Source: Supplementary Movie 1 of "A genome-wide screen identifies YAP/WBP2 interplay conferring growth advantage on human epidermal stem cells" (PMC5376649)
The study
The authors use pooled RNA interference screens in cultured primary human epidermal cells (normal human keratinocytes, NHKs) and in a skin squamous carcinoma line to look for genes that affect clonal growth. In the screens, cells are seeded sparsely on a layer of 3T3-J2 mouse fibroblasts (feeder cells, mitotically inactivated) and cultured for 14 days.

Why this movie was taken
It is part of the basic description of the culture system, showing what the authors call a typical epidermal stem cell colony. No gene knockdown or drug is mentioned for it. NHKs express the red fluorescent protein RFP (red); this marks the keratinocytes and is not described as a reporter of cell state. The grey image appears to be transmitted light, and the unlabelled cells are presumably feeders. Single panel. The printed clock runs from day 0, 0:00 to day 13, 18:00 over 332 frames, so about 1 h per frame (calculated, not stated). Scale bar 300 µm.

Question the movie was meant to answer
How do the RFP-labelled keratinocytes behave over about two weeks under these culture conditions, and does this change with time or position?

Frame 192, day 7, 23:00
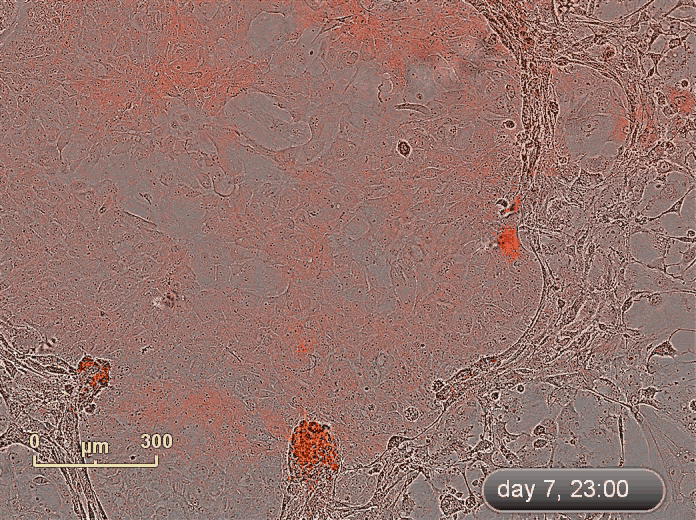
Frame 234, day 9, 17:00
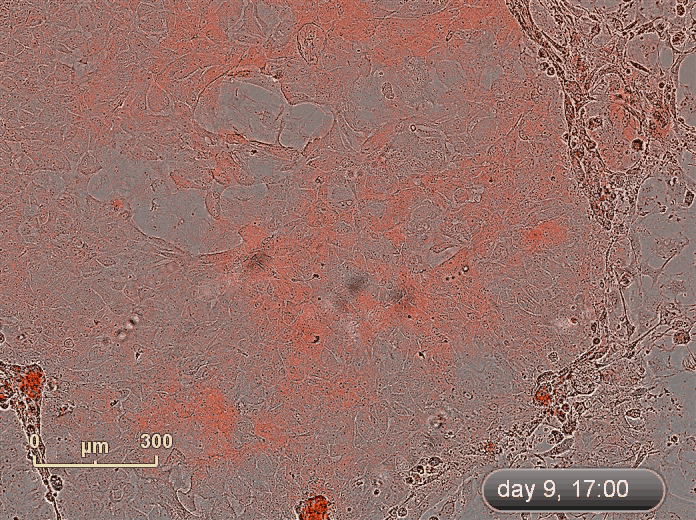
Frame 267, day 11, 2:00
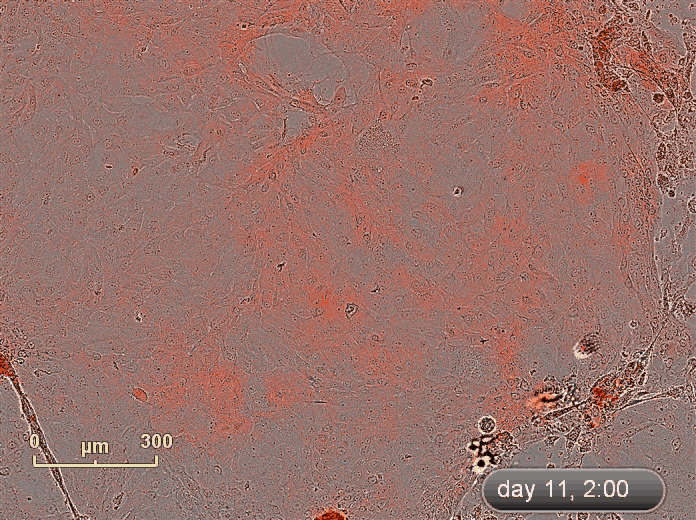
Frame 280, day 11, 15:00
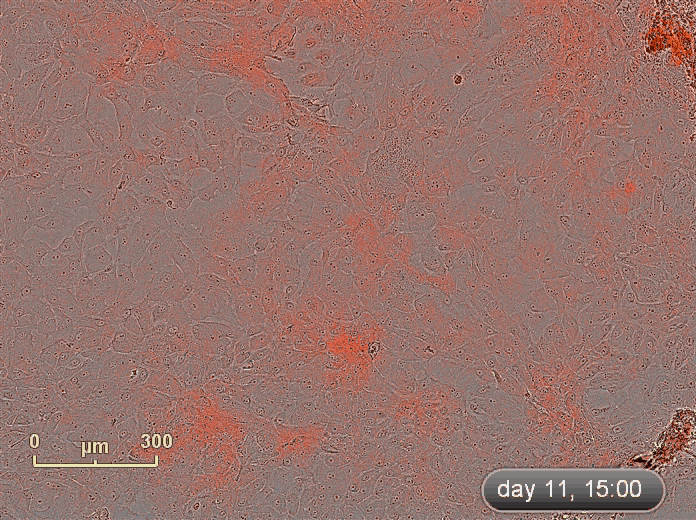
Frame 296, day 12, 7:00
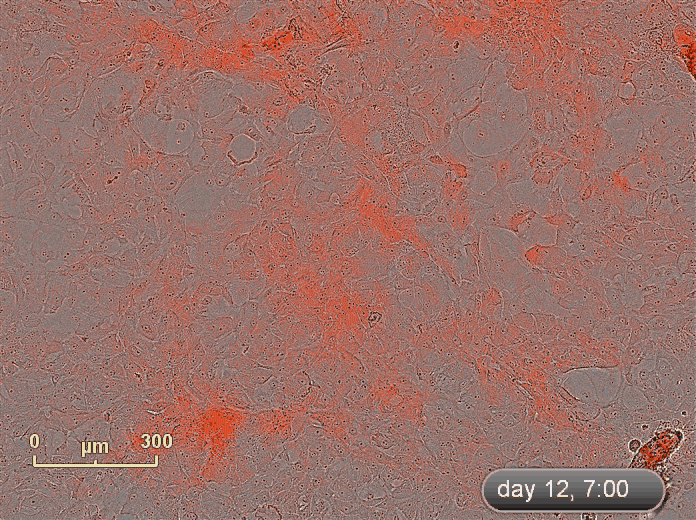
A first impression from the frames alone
A nearly motionless epithelium flows again within an hour of an apparent external disturbance. Seen: through day 10 neighbouring regions hardly move. Between day 10, 22:00 and 23:00 the whole field jumps and loose clumps appear. The sheet then flows locally for about half a day and landmarks separate. My notes record the same jump and revival at the same hour in the study's abortive-colony movie. Inference: the arrested sheet stays competent to move and was held back by something reversible, most simply exhausted medium. The lower-right belt collapses at the same time, so released mechanical restraint may contribute here. If so, late arrest in a 14-day clonal assay partly reflects feeding and not only loss of growth potential.

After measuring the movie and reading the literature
Stalled skin cell sheet revives after apparent feeding
A sheet of human skin cells that had almost stopped moving by day 10 began to move and spread outward within one to two hours of the culture apparently being handled, most likely for a medium change, and a neighbouring slow-growing culture woke up, more weakly, at the same hour.

What is missing comes first. The movies carry no feeding log, mock feed or division marker, so the cause of the revival is inferred; only the motion is seen.

By day 10 the colony has fused into a sheet filling the field and nearly stopped: neighbouring regions move about 1.3 µm/h relative to each other, down from about 4 on days 6-7. Between 22:00 and 23:00 the field shifts rigidly by about 34 px and clumps appear. Relative motion then rises to about 11-21 µm/h for four hours, falls below 4 by frame 276, and returns to about 1 by day 13. Fifty-seven of 58 tiles speed up, and no control time among 185 matches it.

The first reader's 'local flow' needs correcting: much of it is dilation, about 36% in area. Three of three RFP-patch separations grow by 19-38% in 13 h, against 1-2% in the 13 h before. None is measurable in the jump hour itself, so no instant recoil was seen. Spreading and flattening is the likely form, by inference.

The abortive-colony movie shifts almost identically at the same frame, is hazy for that one frame, and revives in 51 of 60 tiles. Its colony region dilates by only 4.5%. Two smaller shared events, on days 3 and 5, fall at the same hour. Gaps of 48 and 120 h suggest a person's schedule, most simply medium changes. Motion rises in 6 of 6 event-by-movie cases.

Some results cut against a simple feeding rule. The first two rises are small; the first has nearly faded over 24 h; two Movie 2 regions did not respond to the second; feeders responded to the third. The largest response follows the longest gap, but also the oldest sheet. Belt release alone is unlikely, as both halves of the sheet respond, but it may have helped. Handling cannot be separated from fresh medium.

The paper presents these movies as typical colonies. Figs 1, 3, 5 and 7, Supplementary Fig. 8 and the passages read show end points, not motion or feeding. The general phenomenon is known: serum or EGF after deprivation mobilises HaCaT sheets. What remains new, after a limited search, is one primary colony on feeders that revives and dilates after apparent routine feeding. That late stillness partly reflects feeding is plausible for motion and spreading; for growth potential it is untested.

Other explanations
A. Lower-right feeder belt release: 10% as main cause, perhaps 30% as contributor to dilation. For: loose clumps on the belt at frame 264; strong dilation only in the belted sheet. Against: both halves respond (left 24 of 24 tiles, right 33 of 34); the left was at least as fast in the first four hours (20.1 vs 14.5 µm/h, only 34 and 59 tile-hours), though 12 h rises are similar (+6.9 and +7.7); flow runs up and left too; no dilation in the jump hour; Movie 2 also revives. Belt cutting was not done.

B. Handling itself (shear, cooling, pH/CO2): 30%. Not separable from feeding. Shared displacements above 6 px well away from the events (pairs 106, 107, 127, 129, 155, 233, 279-315) bring no comparable rise (6 h change at most +0.17), but may be stage errors, not handling. Pair 91 is uninformative, as its window includes event 1.

C. Imaging artefact: under 3%. Rigid shift is subtracted, result holds at three thresholds, RFP patches agree.

D. Coincidental developmental programme: under 3%, given the same hour in two wells.

E. Resumed division driving the dilation: about 10%. Onset within an hour or two is too fast; later division untested.

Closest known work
Nearest: PMC6131553 (Lång 2018, opened by passages). Serum starvation then re-stimulation sets off transient collective motion in confluent unwounded HaCaT sheets; peak 37 µm/h at 8-16 h; EGFR-dependent; EGF suffices; full effect after 48 h starvation, slight after 12-24 h. Same: quiet keratinocyte sheet, restimulation, transient motion, stronger after longer deprivation. Left as new: primary cells on feeders, apparently ordinary feeding, peak at about 2-4 h, outward dilation, in one colony field.

PMC9371707 (opened by passages): serum raises tension and displaces quiescent HaCaT monolayers, from well edges to the centre; larger with deeper quiescence. Differs: inward flow, confined wells.

PMC6904747 (opened by passages): primary keratinocyte colonies on 3T3-J2; optical-flow motion; 2-deoxyglucose slows it; medium changed every 4 days; cites earlier EGF-induced colony dynamics. The passages read show no feeding-locked revival.

PMC10392064 (abstract only): EGF/EGFR controls oral keratinocyte motility and proliferation.

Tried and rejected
Whole-frame phase correlation was dominated by jitter and texture; replaced by tile matching. A first exhaustive run gave no output. Contrast loss as cause rejected. Instant elastic recoil not seen. My earlier statement that abortive colonies show no dilation was withdrawn: the whole-field fit mixed in feeders, and the upper-left colony region alone shows a small one. Dilation after event 2 in main was 4.5% against 2.5% before, unconvincing; a subset of tiles gave 29% there, where the colony was still growing through them. Divisions were not counted, and the sheet soon exceeds the field.

